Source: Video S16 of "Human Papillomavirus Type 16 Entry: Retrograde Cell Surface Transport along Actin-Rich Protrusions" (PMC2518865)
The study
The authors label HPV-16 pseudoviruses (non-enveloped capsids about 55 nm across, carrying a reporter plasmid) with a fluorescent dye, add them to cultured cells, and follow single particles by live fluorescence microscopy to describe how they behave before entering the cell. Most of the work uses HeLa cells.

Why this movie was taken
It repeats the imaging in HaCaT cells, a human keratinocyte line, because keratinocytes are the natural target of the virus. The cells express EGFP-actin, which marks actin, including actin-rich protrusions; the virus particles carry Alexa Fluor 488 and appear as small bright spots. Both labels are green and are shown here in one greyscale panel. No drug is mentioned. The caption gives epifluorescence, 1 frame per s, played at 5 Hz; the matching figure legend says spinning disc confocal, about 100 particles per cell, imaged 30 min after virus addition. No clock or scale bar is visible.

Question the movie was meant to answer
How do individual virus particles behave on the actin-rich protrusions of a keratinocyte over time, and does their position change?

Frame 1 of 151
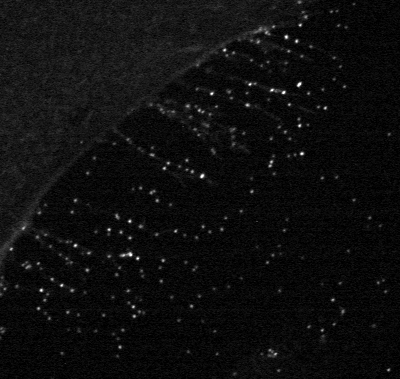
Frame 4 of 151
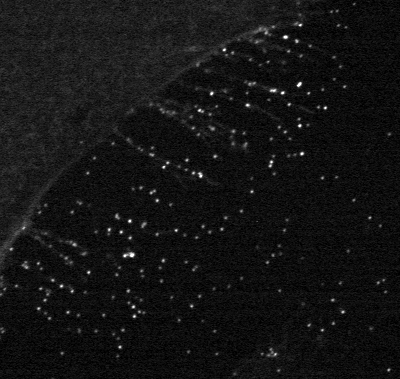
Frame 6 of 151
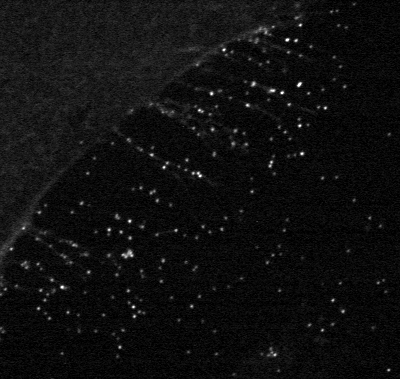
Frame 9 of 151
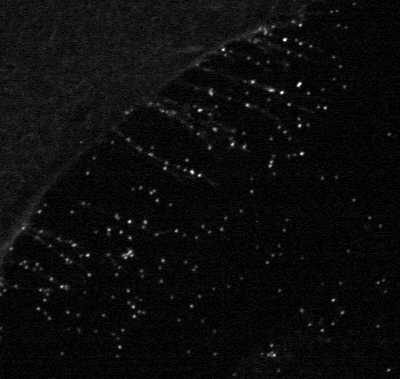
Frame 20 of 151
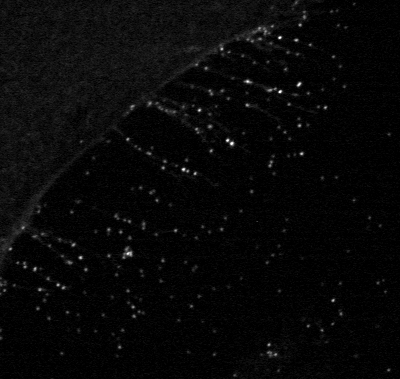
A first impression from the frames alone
Virus gathers at the actin margin, but almost no particles appear over the cell body. Capsids arrive at the upper row's base and pack into a tight group at the crowded bundle's base from about frame 121, where they remain. No comparable spots are seen continuing over the adjacent cell body. At frame 1, about 30 min after virus addition, that body is already nearly free of spots and the protrusion bases are sparsely occupied. At the pace seen here, steady delivery should already have brought in many capsids. Possible explanations are a barrier or loss of coupling where the bundle enters the cortex, movement onto the dorsal surface outside the focal plane, rapid uptake, or transport that started late. The background explains inward travel but not this empty cell body.

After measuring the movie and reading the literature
Virus-like spots linger at the cell edge
In one cultured skin-type cell, bright spots that look like virus particles stay at the slowly retreating cell edge for about two minutes and none is seen moving further in, but the movie shows one thin slice, so viruses on top of the cell would be missed.

The cause cannot be tested here: there is no z-stack, no separate virus colour and no surface quench for this cell. One predicted sign of a barrier, slowing on arrival, came out against it. Of three arriving spots with enough points at the margin, none slowed sharply.

What is seen, in one HaCaT cell and one plane, agrees with the first reader. The body is nearly free of capsid-like spots: 0-5 per ten-frame average deeper than 12 px, in 15 blocks, mostly in crowded corners or on actin texture. The first-block density is about one-sixteenth of that on far glass. A looser threshold counts 1, 3 and 11 in the first, middle and last blocks, probably because the reference spots fade. Haze is not the reason for ordinary in-focus spots: pasted real spots were recovered at 88-100%, and 40 of 40 bright synthetic capsids moving across the rim were followed into the body.

At the margin, 0 of 38 tracks goes deeper than 7 px, and 14 of 17 early ones last to frame 134 or later. Of 13 long tracks, 12 hold their depth within 3.3 px, where protrusion speed would have given 14-16 px; one moves 7.4 px inward. The margin itself retracts by 4-6 px. Some of these spots may be EGFP-actin, because virus and actin share a colour. The bundle base already holds a bright spot at frame 1; the tight group forms by about frames 118-127.

The best explanation is ordinary, and inferred. Capsids on top of the cell lie outside this plane, and few reach the space beneath. The source paper says most virus bound the top surface and some drifted beneath. A later HaCaT study reports limited access to the basal membrane. Against this, HeLa cells do carry virus beneath. Rapid uptake is unlikely, given persistent spots and published uptake over hours. The reader's estimate of missing capsids assumes steady delivery, which is untested.

No other movie settles it: the five opened are all HeLa, and the many puncta in the S12 body cannot be assigned to virus or actin. Fig. 6A shows one protrusion only, Fig. 2H right shows a similar HeLa view without comment, and Figs 4 and 5 follow virus only along protrusions. What is left as new is small: spots holding position at a retracting margin for about two minutes in one cell. A z-stack with virus in a second colour would decide.

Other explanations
Barrier or lost coupling at the cortex (about 10%): the 12 of 13 steady tracks fit, but the three arriving tracks that could be measured show no consistent slowing, and no flow in the body was measured.
Some margin spots are EGFP-actin puncta carried with the rim (about 30% for some, not exclusive): same colour, and many late ones lie away from protrusions. Against for a minority: five were followed in from protrusions.
Rapid uptake (about 3%): 14 of 17 early margin spots persist to frame 134 or later, and published infectious internalisation takes hours (half-time 4 h for the fastest, 11 h for the population in HeLa, similar in HaCaT). A spot that is internalised but stays in place would look the same.
Late start of transport (about 15%, contributory): four fully followed arrivals in 150 s would give about 48 in 30 min only if steady, which is untested; a retracting margin means the protrusions may be recent.
Haze or bleaching hiding in-focus capsids of ordinary brightness (under 5%): spike-in 88-100%, moving synthetic 40 of 40.
Stage drift: about 2 px, corrected; not the cause.

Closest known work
PMC13271742 (passages read), nearest: HaCaT and HPV-16; virus at the periphery, basal membrane hard to reach without active transport. Differs: fixed cells, transfer to the body within 15-60 min after cytochalasin D removal.
PMC3334892 (passages read): slow, asynchronous uptake in HeLa and HaCaT; virus-containing indentations occasionally at protrusion bases by EM.
PMC2518865 (source, passages read).
PMC3186008 and PMC4785137 (not opened; seen only as search results): reviews of filopodial transport.
Left as new: only a live description, in one cell, of spots holding position at a retracting HaCaT margin for about two minutes.

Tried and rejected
Fixed-edge counts suggested a steep rise at the rim (10 to 50) and body entries; rejected because the margin retracts and the stage drifts. The first edge mask leaked along bundles and was rebuilt. My earlier wording that capsids travel in and then stop was tested and withdrawn: of three measurable arrivals none slowed sharply, one slowed by a third and two did not. A virus-free shadow on vacated glass: immobile spots 6-8 per 10^4 px within 4-45 px of the edge, about 11 at 45-100 px, but falling again further out, with only 3-14 per bin; not claimed. S12, S15 and S6 rim kymographs gave no clear measure.

